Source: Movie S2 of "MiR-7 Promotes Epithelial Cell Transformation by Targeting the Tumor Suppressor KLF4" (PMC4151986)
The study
The authors make stable clones of two human epithelial lines, HaCaT (non-differentiated, immortalised skin keratinocytes) and A549 (lung adenocarcinoma), carrying an empty vector (pcDNA), overexpressing miR-7, or overexpressing miR-7 together with KLF4. They compare the clones in tests of growth, movement and tumour formation.

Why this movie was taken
It is one of a set of wound-healing recordings comparing these clones. This one shows a HaCaT clone overexpressing miR-7; companion movies show empty-vector and miR-7+KLF4 HaCaT clones. Cells were grown to 100% confluence in a 35 mm dish and the layer was scratched with a plastic pipette tip. Single greyscale panel, apparently transmitted light, with no fluorescent marker described; Nikon TE300 inverted microscope. The frames carry no clock or scale bar, and the frame interval and total duration are not stated. The file has 171 frames, about 88 of them distinct.

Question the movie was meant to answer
What do HaCaT cells overexpressing miR-7 do after the layer is scratched, and does the cell-free area change over time?

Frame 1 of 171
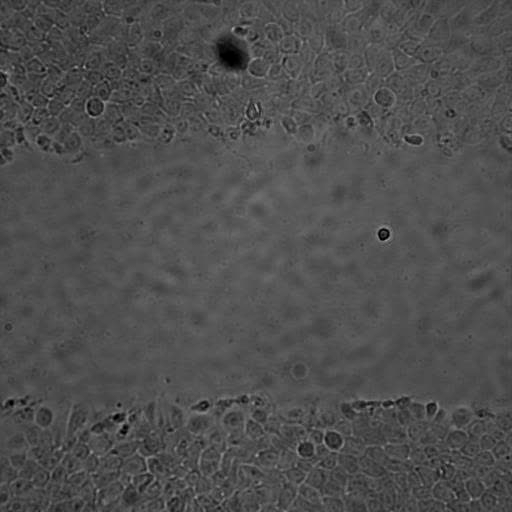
Two confluent sheets of human keratinocytes face each other across a strip from which the pipette tip has just torn their neighbours. HaCaT cells normally hold together through cadherin junctions and desmosomes, and crowding restrains their movement and division. In keratinocyte layers generally, a scratch lifts that restraint: damaged cells release signals such as ATP and EGF-receptor ligands, edge cells push out Rac-driven lamellipodia, and the rows behind follow through their junctions, with division adding cells later. This clone makes extra miR-7, which represses many transcripts. Targets reported elsewhere include EGFR and PAK1, whose loss should slow migration; KLF4, which the companion clone restores, restrains proliferation and supports epithelial character in many epithelia. The outcome is therefore not obvious in advance.

The wound is still fully open, about half the field's height, and holds only an isolated round body, probably a detached cell or fragment. Behind both margins the cells remain packed as a polygonal mosaic. Dark, shrunken clumps along the edges are probably cells crushed by the tip. Scattered round cells could be in mitosis or detaching. On the lower margin, a few cells are stretched toward the gap, perhaps early spreading or merely deformation by the scratch; one frame cannot tell.

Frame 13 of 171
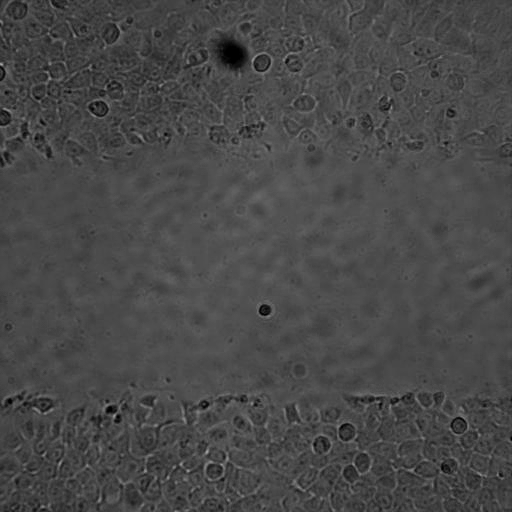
The keratinocytes have begun to respond at the cut edges, but closure has barely started. Edge cells are spreading more than travelling: both margins have moved only a fraction of a cell to about one cell into the gap. Faint, smooth fringes now extend beyond the cell bodies, notably between the debris clumps on the lower margin, and are probably thin, actin-driven lamellipodia. Near one end of that margin, a cell that was round appears to have flattened against the edge. The margins remain continuous and no attached cell has broken away, so junctions probably still hold the sheet together.

Behind the edge, more cells look round and sharply outlined, and at least some are in mitosis. In a pair in the lower sheet that shifts slightly toward the wound, one cell briefly looks flatter, then is round again with a dark bar across its middle, as chromosomes aligned on a metaphase plate would look. A round cell in the upper sheet shows a similar bar. Others have no visible bar, so loosening or dying cells remain possible among them. The isolated body drifts across the gap without spreading, which supports a detached cell or fragment rather than a migrating one.

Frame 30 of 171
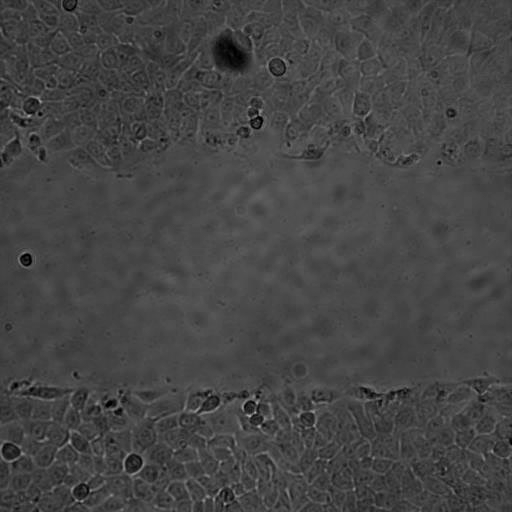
The keratinocytes are still reorganising their edges more than closing the wound: each margin gains only a fraction of a cell's width, and the gap stays wide open. Some edge cells flatten and lengthen along the cut. One on the lower margin changes from a compact spindle into a long, low cell, and another on the upper margin becomes a crescent. This could reflect spreading constrained by neighbours, or tension in a marginal actomyosin cable, which this contrast cannot show. No attached leader cell breaks away, so the sheets probably remain junctionally coupled.

Behind the margins, some cells now appear to complete division. The upper-sheet cell that showed a dark, plate-like bar is replaced by two small bodies, which then merge into the layer. In the lower sheet, two adjoining round cells carry similar bars, give way to a cluster of three or four small bodies, and leave a polygonal mosaic, most simply two divisions side by side. Another shows two parallel bars, as separating chromosomes would, before losing its round form. Other round cells become ragged clusters of small spheres, as one does near the upper margin, which fits blebbing at the end of mitosis or apoptotic fragmentation. One upper-sheet cell stays round throughout, so rounding alone cannot measure proliferation.

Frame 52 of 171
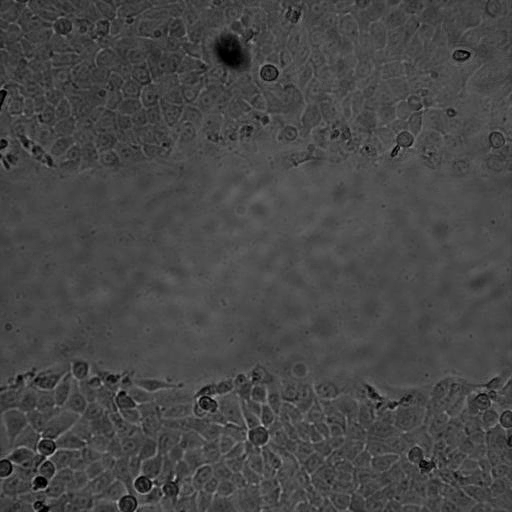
The lower keratinocyte sheet is starting to advance, but locally rather than as an even front. One small edge cell becomes wedge-shaped, then rises about a cell length beyond its former position, fastest in the second half of the interval. Cells behind it lengthen toward it and stay in contact, as expected if junctions transmit its pull, although pushing from behind could contribute. A second bulge forms near the middle of this margin, and the long, low edge cell beside the wedge becomes a tapered spindle. This unevenness makes a taut, continuous actomyosin cable less likely here. The upper margin gains much less, so the wound remains wide open.

Round cells become more numerous in the lower sheet. One beside the edge stays round for most of the interval, then looks two-lobed, possibly dividing, though blebbing is not excluded. The upper-sheet cell that was already round still has not divided or flattened, which suggests prolonged arrest or loosening. The isolated body has left the field, strengthening the case that it was unattached.

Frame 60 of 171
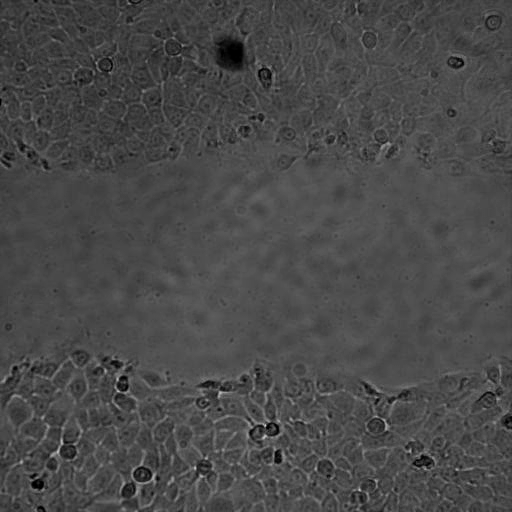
The lower keratinocyte sheet keeps creeping into the wound, and cells beside the wedge-shaped leader begin to catch up. The leader gains only part of a cell length and stays attached. Its neighbours rise beside it, so the point becomes a broader shoulder, probably through junctional pulling plus their own crawling. The spindle beside it shortens and broadens, and the far end of this margin also bulges forward. On the upper margin, one edge cell extends a tapered body, but little ground is gained and the wound stays wide open.

Division continues: a large round cell behind the middle of the lower margin is replaced by two smaller, adjoining round cells, and another round cell in that sheet shows the dark bar expected of a metaphase plate. Loss is likely too. The long-rounded upper-sheet cell shrinks and darkens into an irregular body, favouring death over mitosis. The two-lobed cell near the lower edge leaves only a small round body and no clear daughter pair, which weakens the earlier division reading.

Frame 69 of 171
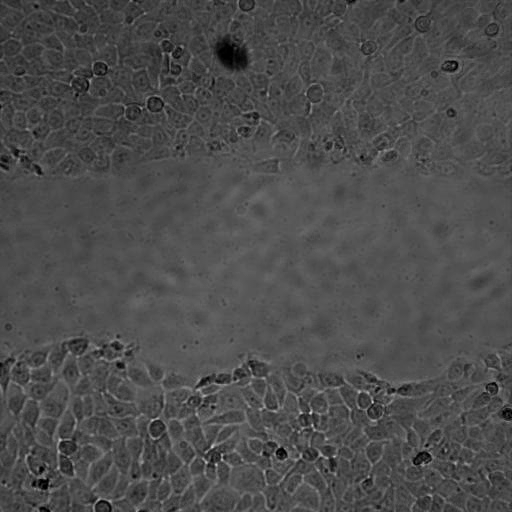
The lower keratinocyte sheet is still advancing as a coupled front, gaining roughly half a cell length. The broad shoulder keeps its lead, and cells in the recess beside it now crowd outward: the former spindle gives way to two adjoining, dome-fronted cells, either through a neighbour moving in or an unseen division. Dark debris moves forward with the margin, so it is probably stuck to living cells and carried rather than blocking them. On the upper margin, the tapered cell broadens into a blunt block but gains little ground, suggesting spreading without much traction. The gap remains wide open.

Division continues in this miR-7 clone. Deep in the lower sheet, a large round cell is replaced by two small touching ones, which then are no longer distinguishable as round cells, as expected if daughters flatten back into the layer. The earlier presumed daughter pair also loses its compact, rounded form, strengthening that reading. A dark two-lobed body near the lower edge dwindles to a small remnant, more like death than division.

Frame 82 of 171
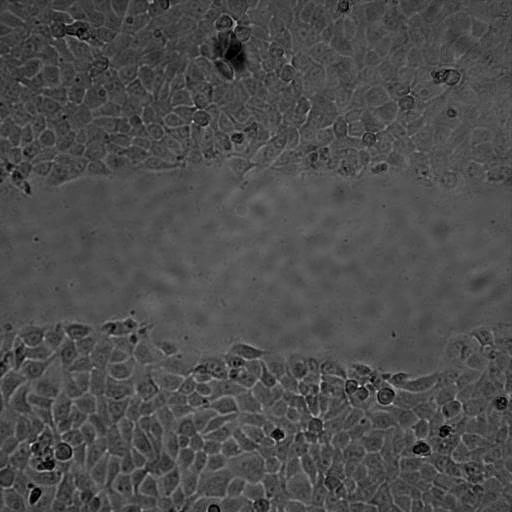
The lower keratinocyte sheet now advances along its whole edge by roughly half to one cell length, at a fairly steady pace, while the upper sheet gains about half as much. The wound, originally about half the field's height, is down to roughly a third. Fresh edge cells take up the lead. In the recess beside the shoulder, one bulges out as a knob and then tapers into the gap, and mid-margin a spindle-shaped cell moves in front of the debris clump. Polygonal cells fill in behind them without visible breaks, so collective crawling with intact junctions remains the best explanation. On the upper margin, the blunt cell becomes pointed again with little gain, consistent with unstable protrusion or weak adhesion.

Near the lower edge, one of two round cells is replaced by two smaller touching ones, probably daughters, which remain rounded. A deeper round cell shrinks, darkens and disappears, leaving division or death unresolved. Crawling, rather than these few divisions, probably drives most closure.

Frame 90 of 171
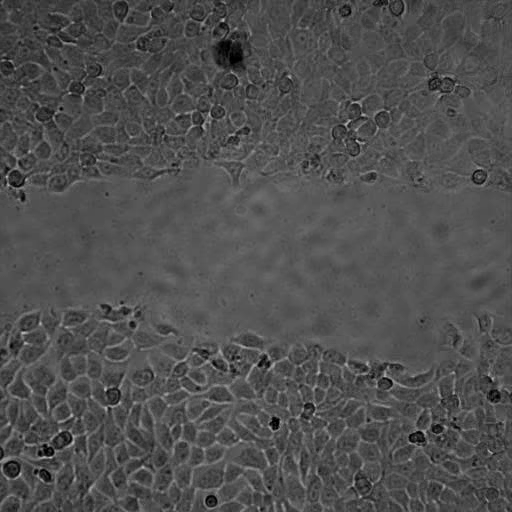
Both keratinocyte sheets are now moving, though the lower still gains more. Its leading shoulder advances by roughly half a cell length, carrying the attached debris, while the mid-margin spindle broadens into a dome as neighbours rise to meet it. The long cell in the remaining recess bends into an arc along the edge. Concave edges in other epithelia often carry tensed actomyosin, but stretching by faster neighbours would look similar. The upper margin creeps forward slightly, and its pointed cell becomes a concave-sided triangle with a slim process in the gap but a broad base still in the sheet, so it is probably pulling against its junctions. The wound remains open at just under a third of the field's height.

Rounding rises most clearly in the upper sheet, where a cluster of about five forms. A long-rounded lower cell elongates and becomes two-lobed, probably dividing. The presumed daughters near the lower edge are no longer distinguishable, consistent with flattening, though loss is possible.

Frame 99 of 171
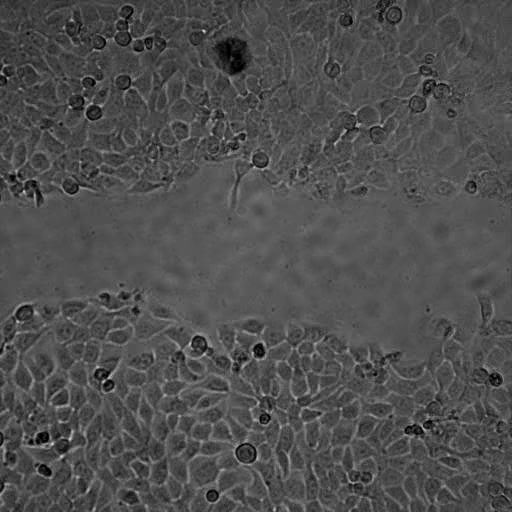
Both keratinocyte sheets now contribute clearly to closure, and the wound narrows to about a quarter of the field's height. The upper edge, which lagged before, creeps forward by up to about a cell width. Its triangular cell draws out into a spindle whose slim process lengthens steadily into the gap while its body stays in the sheet. That suggests persistent protrusion against junctional restraint, although its neighbours have not yet followed. The lower margin gains a similar distance, and a cell near one end extends upright as a narrow column.

Some cells round up within the lower margin even as it advances, including one that was polygonal at the leading shoulder. This fits entry into mitosis without halting the front, but weakened adhesion is also possible. Behind the shoulder, a cell that was already round at the start of the interval gives way late to two smaller touching ones, most simply a division. Another elongated, two-lobed cell deeper in that sheet leaves dark, irregular bodies rather than a clear daughter pair, so its fate is uncertain.

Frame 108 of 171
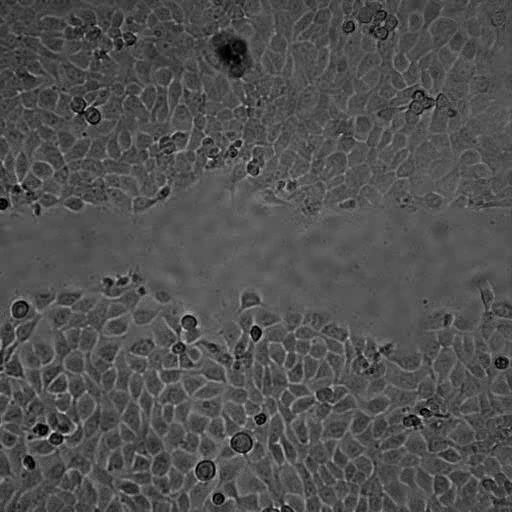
Both keratinocyte sheets keep converging, and the wound narrows to roughly a fifth of the field's height. The upper edge gains about half a cell width. On the lower margin, the shoulder advances with its attached debris, while a mid-margin dome cell pushes out as a knob ahead of its neighbours, its base still joined to the sheet. Leadership still passes between edge cells, as local protrusion with junctional coupling would produce. The upper spindle's long process is lost late, leaving only a faint thread. It probably retracted or flattened as nearby edge cells moved up, so that cell never became a lasting leader.

The two small round cells behind the shoulder are replaced early by polygonal cells, strengthening the reading of division. Many round cells in the upper sheet also disappear, leaving a continuous mosaic consistent with post-mitotic flattening, though some may have detached. A new cluster of round cells appears farther back there. The large round cell deep in the lower sheet remains undivided, and another rounds up nearby.

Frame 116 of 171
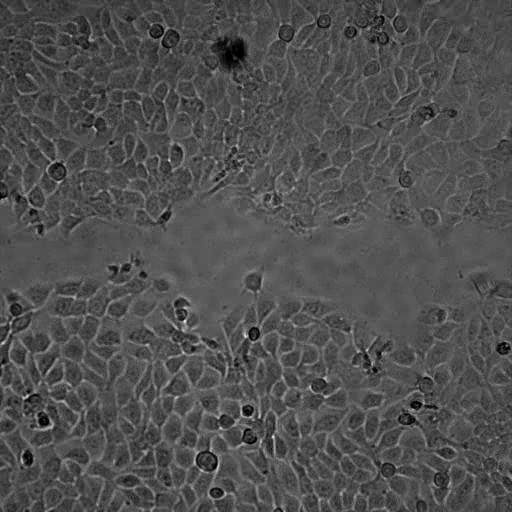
Both keratinocyte sheets keep closing the wound, now to roughly a seventh of the field's height, and the upper one gains at least as much ground as the lower. Its edge advances up to about a cell width and begins filling the recess left behind earlier, where cells stretch obliquely along the margin, probably drawn by faster neighbours. In the lower sheet, the mid-margin knob cell first tapers, then becomes a rounded body held by a thin strand, probably a retraction fibre. The earlier picture of leaders staying broadly joined to the sheet therefore does not hold for this cell, which is close to breaking away or rounding for mitosis.

One of the two large round cells deep in the lower sheet gives way to two smaller cells that then separate, most simply a division; its neighbour remains undivided. The round cell behind the shoulder becomes two stacked bodies, possibly daughters. Another near the edge blebs into small spheres, leaving a smaller round body, so its fate is uncertain.

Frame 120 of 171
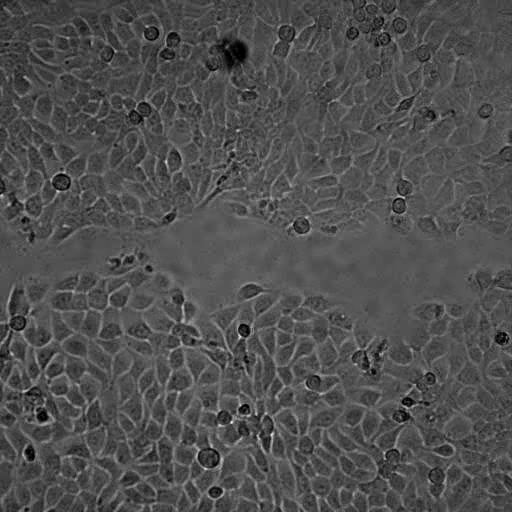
The mid-margin leader in the lower sheet does not break away. The cell that hung by a thin strand now lies flattened along the edge as a teardrop with a pointed process, its neighbours close beneath it. It therefore re-spread or was drawn back as they caught up, which argues against the detachment or mitotic rounding suggested earlier. The gap narrows only slightly, with the upper sheet creeping further into its recess. These changes appear in a single step, so their speed and order are unresolved.

Division is the clearer activity. The two stacked bodies behind the shoulder are replaced by flatter cells sharing a border, as expected of daughters rejoining the sheet. In the upper sheet, one large round cell gives way to two smaller touching ones, and another round pair appears nearby. A cell also rounds at the upper margin, probably entering mitosis. Extra miR-7 clearly does not abolish proliferation here, though the large round cell deep in the lower sheet remains undivided.

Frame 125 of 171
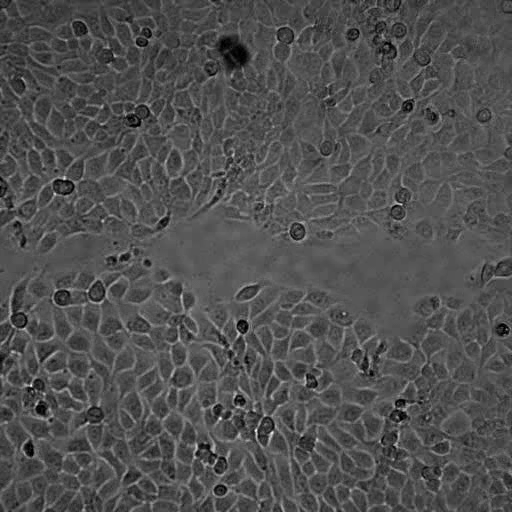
Cell turnover dominates this step, and the wound narrows only slightly. Near one end of the lower margin an edge pair bulges further into the gap, while the mid-margin teardrop loses its point and becomes a plump oval still lying against its neighbours, so its re-attachment holds. Just behind the leading shoulder, two polygonal keratinocytes round up, and another does so deeper in the sheet, probably entering mitosis.

Upper-sheet cells appear at successive division stages: a large round cell becomes two-lobed, as in cytokinesis; another is replaced by two small touching cells; and the nearby earlier pair is no longer distinguishable as round cells, consistent with daughters flattening. The cell rounded at the upper margin remains undivided.

The large round cell deep in the lower sheet finally changes, leaving a lobed, blebbed cluster beside a smaller round body. It was round in only four successive distinct images, no longer than some cells here that went on to divide, so it need not have been arrested. Division with vigorous blebbing and death both fit. The changes fall in one step, so their order is unknown.

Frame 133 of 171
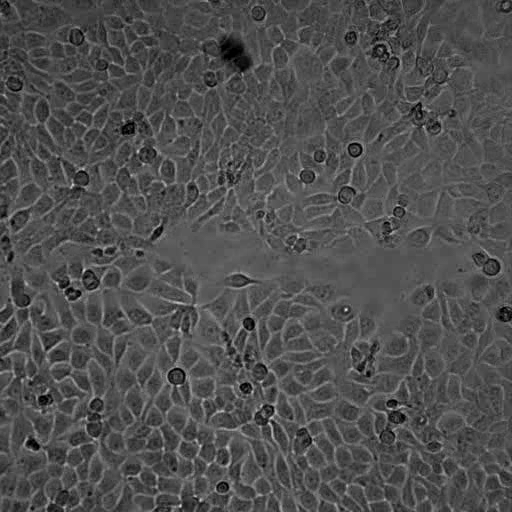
Both keratinocyte sheets converge again. At one end, beside the shoulder, they come together around the carried debris, though an obscured sliver could remain. Elsewhere the gap persists, narrowest near the mid-margin leader. That cell rounds slightly, then draws out a point along the edge rather than across it, so it protrudes without leading a straight advance. Just behind the margin in the recess, cell borders straighten and converge on one spot, probably under local tension.

Division runs alongside closure, even at the front. The cell rounded at the upper margin becomes a small cluster, then paler, flattening bodies still at the edge, most simply daughters spreading into the wound. In the lower sheet, the deeper rounded cell splits into two stacked cells, and one of the pair behind the shoulder becomes smaller touching bodies while its partner remains rounded. Another large cell newly rounds up. Small polygonal cells now occupy the blebbed cluster's place, favouring division with blebbing over death, although neighbours could have filled in.

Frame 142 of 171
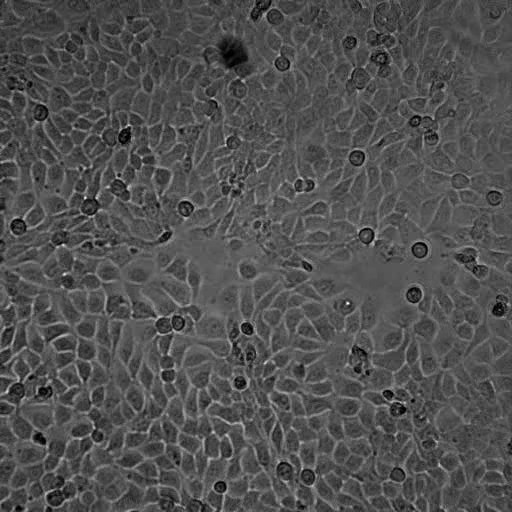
The two keratinocyte sheets now appear to meet at a second place, mid-wound, leaving pockets of bare substrate instead of a continuous strip. The bridge forms where the upper-margin division cluster lay: flattened, elongated cells there slant across toward the lower sheet, supporting daughters that spread into the wound, although neighbours may contribute. The lower mid-margin leader loses its pointed process and becomes a plump, rounded body at the edge, so closure here does not depend on its continued protrusion.

Division clearly accompanies this movement. The large rounded cell in the lower sheet becomes two stacked daughters, which then shrink and begin to blend into the layer. Where borders had converged, cells round up and end as an adjoining pair, so mitotic rounding or division may explain that apparent tension point. An upper-sheet cell also becomes a touching pair. Late on, cells round at both edges of the larger pocket, probably entering mitosis, while a former round pair nearby becomes irregular and blebbed, its fate uncertain.

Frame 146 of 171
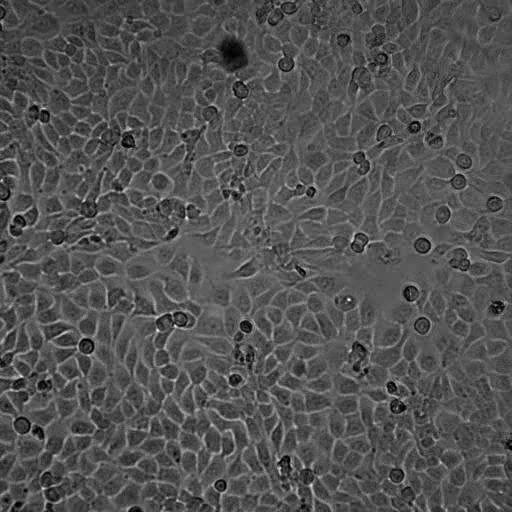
Division is now the most conspicuous activity, while the two bare pockets shrink only slightly. At least four single round keratinocytes in the upper sheet are replaced by smaller touching pairs. One lies beside the larger pocket, supporting the earlier reading of mitotic entry there and placing new cells where they could spread into the gap. The two other cells rounded at that pocket's edges remain undivided, and further cells round up in both sheets, including several well behind the wound. In the lower sheet, the stacked daughters become polygonal and share borders with their neighbours, as expected when adhesion is rebuilt after mitosis.

The lower mid-margin leader re-spreads from a plump body into a pointed wedge beside the bridge, so its rounding was reversible, probably cycling between protrusion and retraction. Not every rounded cell fares well: one deep in the lower sheet becomes a dark, lobed cluster, more suggestive of death than of paired daughters. Everything changes in one final step, so the order is unresolved.

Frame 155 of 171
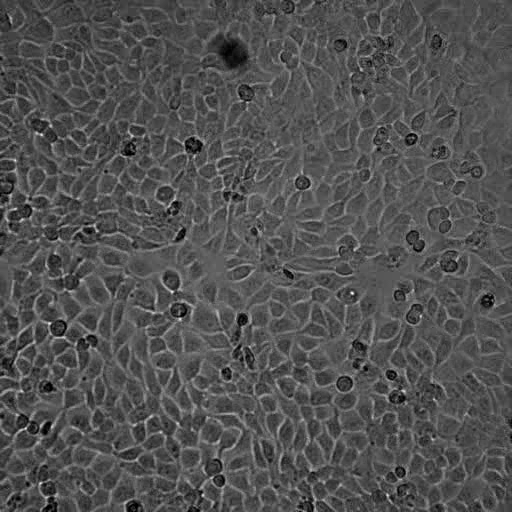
The keratinocytes are closing the last two pockets by spreading and bridging, with new cells being added at their edges. The larger pocket shrinks to a small remnant, losing most of its smooth, cell-free area over two successive images, as cells crowd in from all sides. In the smaller pocket, faintly outlined, probably very thin cells now cover most of the space, so its true border is hard to place. The bridge between them broadens. The former mid-margin leader loses its wedge shape and becomes a plump oval lying along the bridge, again showing that closure continues without a persistent leader.

The two remaining undivided round cells at the larger pocket give way to touching pairs, strongly supporting mitosis there, and another just behind its lower edge becomes two-lobed. Farther back, near the end that closed first, a round cell is replaced by a pair late in the interval, while its neighbour first darkens, then rounds, probably entering mitosis. Several deeper upper-sheet cells also divide. A dark lobed cluster in the lower sheet dwindles into separate fragments, favouring death. Division remains plentiful in this miR-7 clone, even as bare space nearly disappears.

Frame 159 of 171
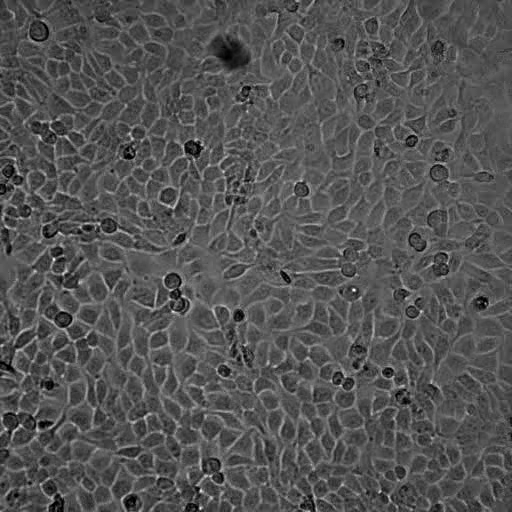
The keratinocytes are now mostly remodelling and dividing within a nearly closed layer; the last remnant of the larger pocket shrinks to a sliver that may already be covered by thin cells. Beside it, a plump cell at the end of the bridge rounds up, probably entering mitosis, and may slow spreading there. The oval cell at the other end of the bridge becomes tapered again, as expected if it still switches between spreading and retraction even with contacts around it.

Just behind the larger pocket's lower edge, the two-lobed cell resolves into two separate bodies, supporting division. A deeper lower-sheet round cell becomes a touching pair, while an earlier pair flattens back among its neighbours. At the lower edge of the smaller pocket, one cell becomes fully spherical; the round cell beside it changes into overlapping bodies with a small dark sphere, so division and blebbing both remain possible. An upper-sheet round cell breaks into small, uneven bodies, favouring death. Nearly all of this appears in the final step, leaving its order unresolved.

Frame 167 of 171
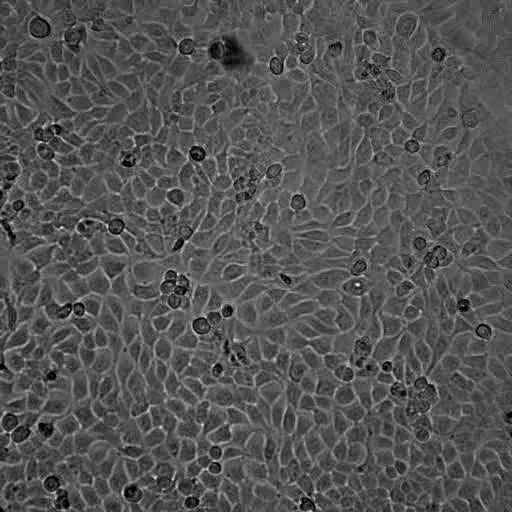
The keratinocytes have now almost restored a continuous layer, and division continues at the site of repair. Where the larger pocket was, polygonal cells meet across the former gap. In the smaller pocket, a flat patch at first too smooth to interpret ends as a broad, thinly outlined cell with a faint nucleus, so it was probably covered by a very thin cell rather than bare; neighbouring flat patches may be similar, or small remaining gaps. The oval bridge cell loses its taper and broadens, consistent with spreading among contacts rather than leading.

The large round cell at the smaller pocket's lower edge persists through the first change, then gives way to smaller bodies. Together with the roughly three small bodies already beneath it, these make a cluster of about five, so one ordinary division is enough to explain it. Deeper in the lower sheet, another round cell yields a pair, while a plump cell nearby tapers and then rounds. Several upper-sheet cells newly round up too, probably entering mitosis. At the end that closed first, round cells give way to a speckled, perhaps blebbing patch, then polygonal cells, so recovery or replacement by neighbours are both possible. Closure has not yet visibly quieted proliferation.

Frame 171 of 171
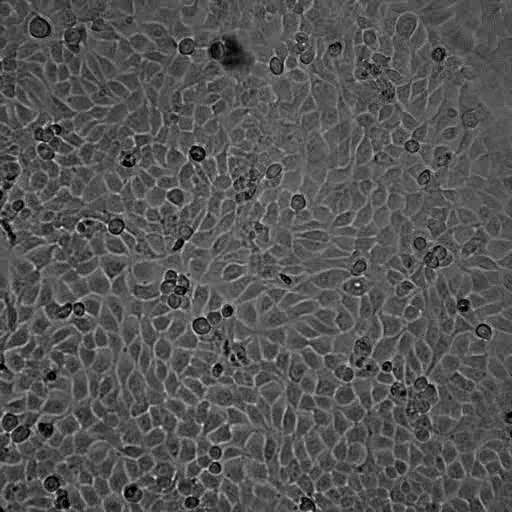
The keratinocytes show no resolvable change in this last interval: the cluster of about five small round cells at the former pocket's lower edge, the bridge cell and the rounded cells in both sheets all keep their shapes and positions. Because many frames in this file repeat, such complete stillness, even in rounded and blebbing cells, most likely reflects the same image held to the end. It is not evidence that migration or division has stopped.

The recording therefore ends with this miR-7 clone having replaced almost all the cell-free strip with a near-continuous layer, apart from flat patches that could be very thin cells or small remaining gaps. Junctionally coupled spreading and crawling probably did most of this, with divisions adding cells, including at the wound edge. Extra miR-7 thus prevents neither closure nor proliferation, but whether it speeds or slows them, or acts through KLF4, requires the empty-vector and miR-7+KLF4 clones.

